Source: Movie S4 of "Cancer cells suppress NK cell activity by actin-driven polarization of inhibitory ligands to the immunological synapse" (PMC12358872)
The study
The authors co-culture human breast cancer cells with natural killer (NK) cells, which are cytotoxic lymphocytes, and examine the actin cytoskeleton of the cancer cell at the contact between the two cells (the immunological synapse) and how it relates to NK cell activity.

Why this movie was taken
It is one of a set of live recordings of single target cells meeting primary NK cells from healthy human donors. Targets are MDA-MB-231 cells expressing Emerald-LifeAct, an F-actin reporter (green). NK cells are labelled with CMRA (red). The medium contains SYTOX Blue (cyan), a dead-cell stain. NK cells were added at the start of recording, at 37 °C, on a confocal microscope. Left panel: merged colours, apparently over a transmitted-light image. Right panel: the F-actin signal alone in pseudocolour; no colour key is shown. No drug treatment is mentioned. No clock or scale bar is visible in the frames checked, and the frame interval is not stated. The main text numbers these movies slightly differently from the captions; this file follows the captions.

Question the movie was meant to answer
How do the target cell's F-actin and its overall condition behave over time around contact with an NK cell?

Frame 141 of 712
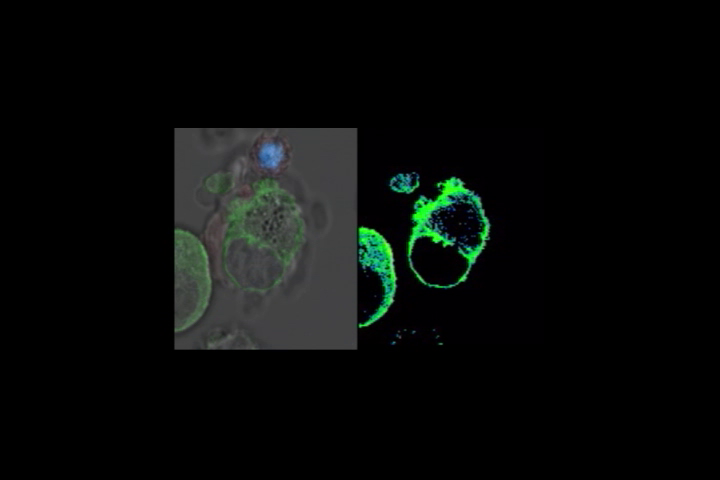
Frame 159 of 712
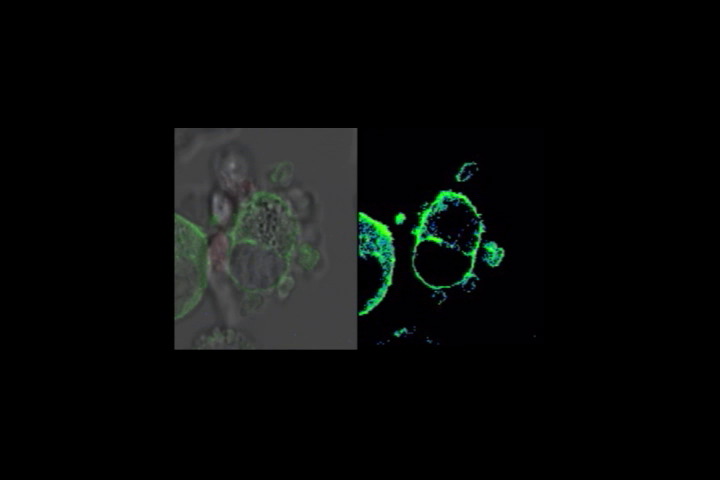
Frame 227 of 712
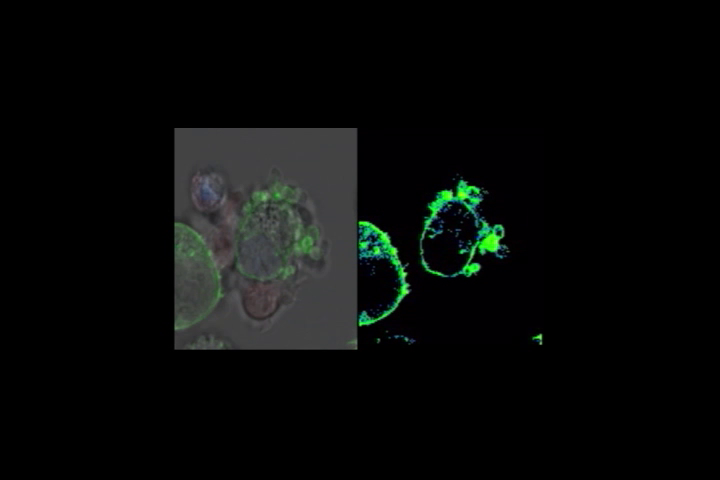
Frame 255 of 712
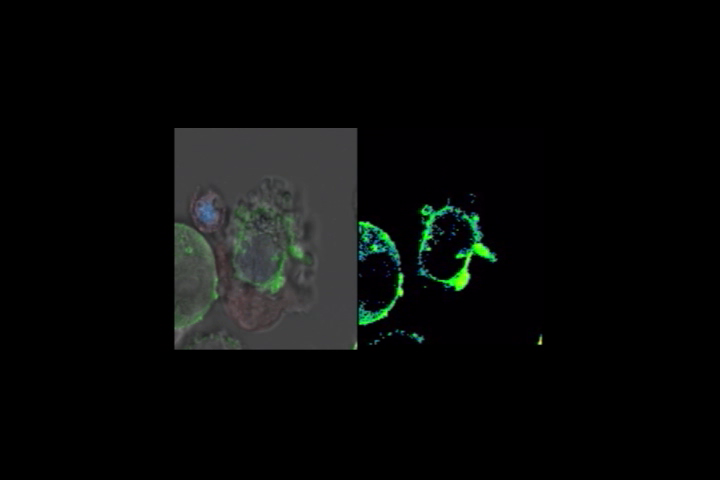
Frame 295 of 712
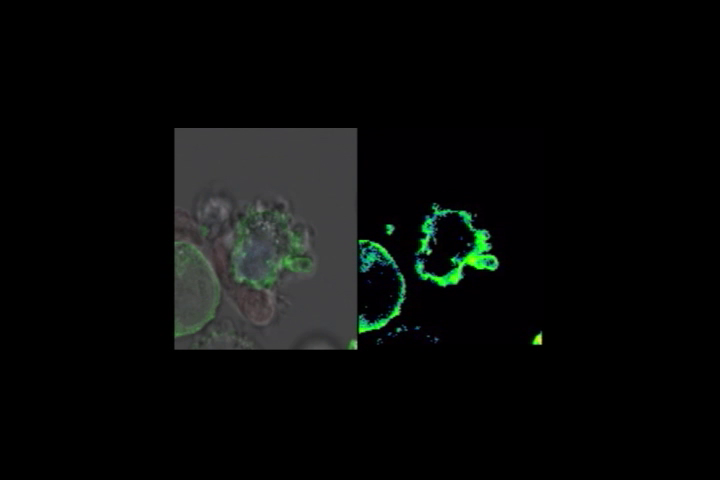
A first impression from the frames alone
A persistent bleb site sits where a perinuclear actin band joins the cortex. From about frame 141 a thin LifeAct band crosses the cell along the nuclear edge and meets the cortex on both flanks. It fragments between frames 203 and 227, leaving inward spurs that can be followed to about frame 304. The LifeAct-dense bleb on the outer flank lies close to that junction through frames 159-323, while blebs elsewhere come and go. The junction may be a mechanical weak point or a node where perinuclear and cortical actomyosin pull together, so internal actin architecture could set where an apoptotic cell blebs. The notes describe the band and bleb separately and do not link them.

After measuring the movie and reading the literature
A dying cancer cell keeps bulging beside its nucleus
In one breast cancer cell killed by a natural killer cell, actin-rich bulges kept reappearing for about 18 minutes on one side, close to but not exactly at the place where the actin-lined edge of the nucleus meets the cell surface, and nothing shows that the nuclear edge chose the site.

What could not be tested comes first: whether rim and bleb lie at the same height, whether other cells repeat the pattern, and whether cutting the rim moves the site. The test that could be run, whether blebs follow the junction, did not support a causal link.

The target cell dies by blebbing after NK contact. Its nucleus lies against the lower cortex and a thin LifeAct line runs along the upper nuclear edge. The line is real in 10 of 10 images from 131 to 217, brighter than the cytoplasm above and the nucleus below. It is best read as a perinuclear actin rim in section (inference). It then breaks, leaving inward spurs that rest on viewing because the late control scans fail.

The recurrent bleb site is also real. LifeAct lies outside the right flank in 15 of 17 images over about 18 minutes; the upper pole is used in 35%. It is a reused site with gaps, not one lasting bleb.

The match to the junction is near but inexact. Signal appears within 25 degrees in 14 of 16 images, yet the strongest free-side sector is that close in only 10 of 16, and in three it is at the upper pole. Bleb centres sit a median 21 degrees to the cytoplasmic side. The exact junction ranks 7th of 45 shifted positions, and transmitted-light texture 11th.

Blebs and junction do not move together significantly. A shuffle test favoured the junction, but not while the rim was intact; the effect came from six late images in which junction placement was circular. The left end is a poor control: NK cells and a neighbour cover it. It is mostly quiet, but once, at 169, it did protrude at the junction, which favours the rim idea slightly.

Of the five other movies none shows the pattern, and none is a fair test: S1-S3 targets survive, while S5 and S6 form one large bleb near the NK contact.

The source paper reports blebbing within 20 minutes; Fig. S1D shows the rim without comment. The nearest paper opened describes perinuclear actin rings after calcium entry, without bleb sites in the passages read. What is left is a co-location in one cell.

Verdict: a good description of one cell. Blebbing on the free flank, perhaps bounded by where the nucleus fills the cell, is the simpler view; a rim-driven site stays possible at about 15%.

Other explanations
1. The band end sets the site, as weak point or pulling node (about 15%). Needs: (a) the site tracks the junction, (b) both ends bleb, (c) same height in 3D, (d) other cells, (e) perturbation. (a) came out against or unclear: rank correlation of angles 0.40, p=0.14; of changes 0.26, p=0.37. Shuffling junction angles gave p=0.001 over all images, but p=0.15 to image 217 and p=0.32 to 247; only the six images from 255 carry it (p=0.015), and there I placed junctions by spurs pointing at the bleb root, which is circular. (b) is confounded: the left end is covered, yet protruded once (169), a point in favour. (c)-(e) cannot be run here.
2. Nuclear geometry without band mechanics (about 15%): the first cortex with cytoplasm behind it lies just above the nuclear edge. For: cytoplasmic-side offset; signal 2.2 at -20 deg. Against: blebs on the nuclear side at 159 and 227-255.
3. Optical-plane effect (about 5% as full account): fits the gap at 169 and apparent detachment at 217; does not by itself explain 15 of 17 images.
Frame repeats were removed and merged-panel signal was used, so pseudocolour does not create the pattern.

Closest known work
Nearest opened: PMC5140269, calcium-mediated actin reset: perinuclear LifeAct ring with cortical loss, including MCF-7; differs: transient over minutes, and no killing or cell-surface bleb site in passages read. 
PMC5532237 (opened): cell geometry can predict bleb sites in Dictyostelium; differs: migrating cells, contour curvature and linkers, no nuclear rim in passages read. 
PMC8323222 (opened): NK-killed epithelial cancer cells lose F-actin and form large blebs; closer to S5-S6; no nuclear-edge site in passages read. 
PMC7501853 (opened): nesprins redistribute in apoptosis; no bleb position in passages read. 
PMC12868199 (opened; abstract): Emerin/ERM support of an INF2-dependent rim; my keywords found no apoptosis or blebs. 
PMC8087448 (not opened, abstract): ROCK1 cleavage needed for apoptotic contraction and blebbing. 
Left as new: only the single-cell co-location of rim end and recurrent bleb site. No paper on that link appeared in title/abstract searches.

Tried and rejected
Automatic outlines failed on several images; hand tracing limits all angle values. Angle correlations were not significant. The p=0.001 shuffle result was rejected as proof because it depends on late, circular junction placement. Shifted positions: the junction ranks only 7th of 45, and texture 11th of 45. My first statement that the left junction has almost no bleb signal was too strong: 5 of 16 images pass threshold and one is a clear protrusion. S5 and S6 gave no usable match. 'Band is only bright cytoplasm' was rejected: the ridge exceeds both sides.

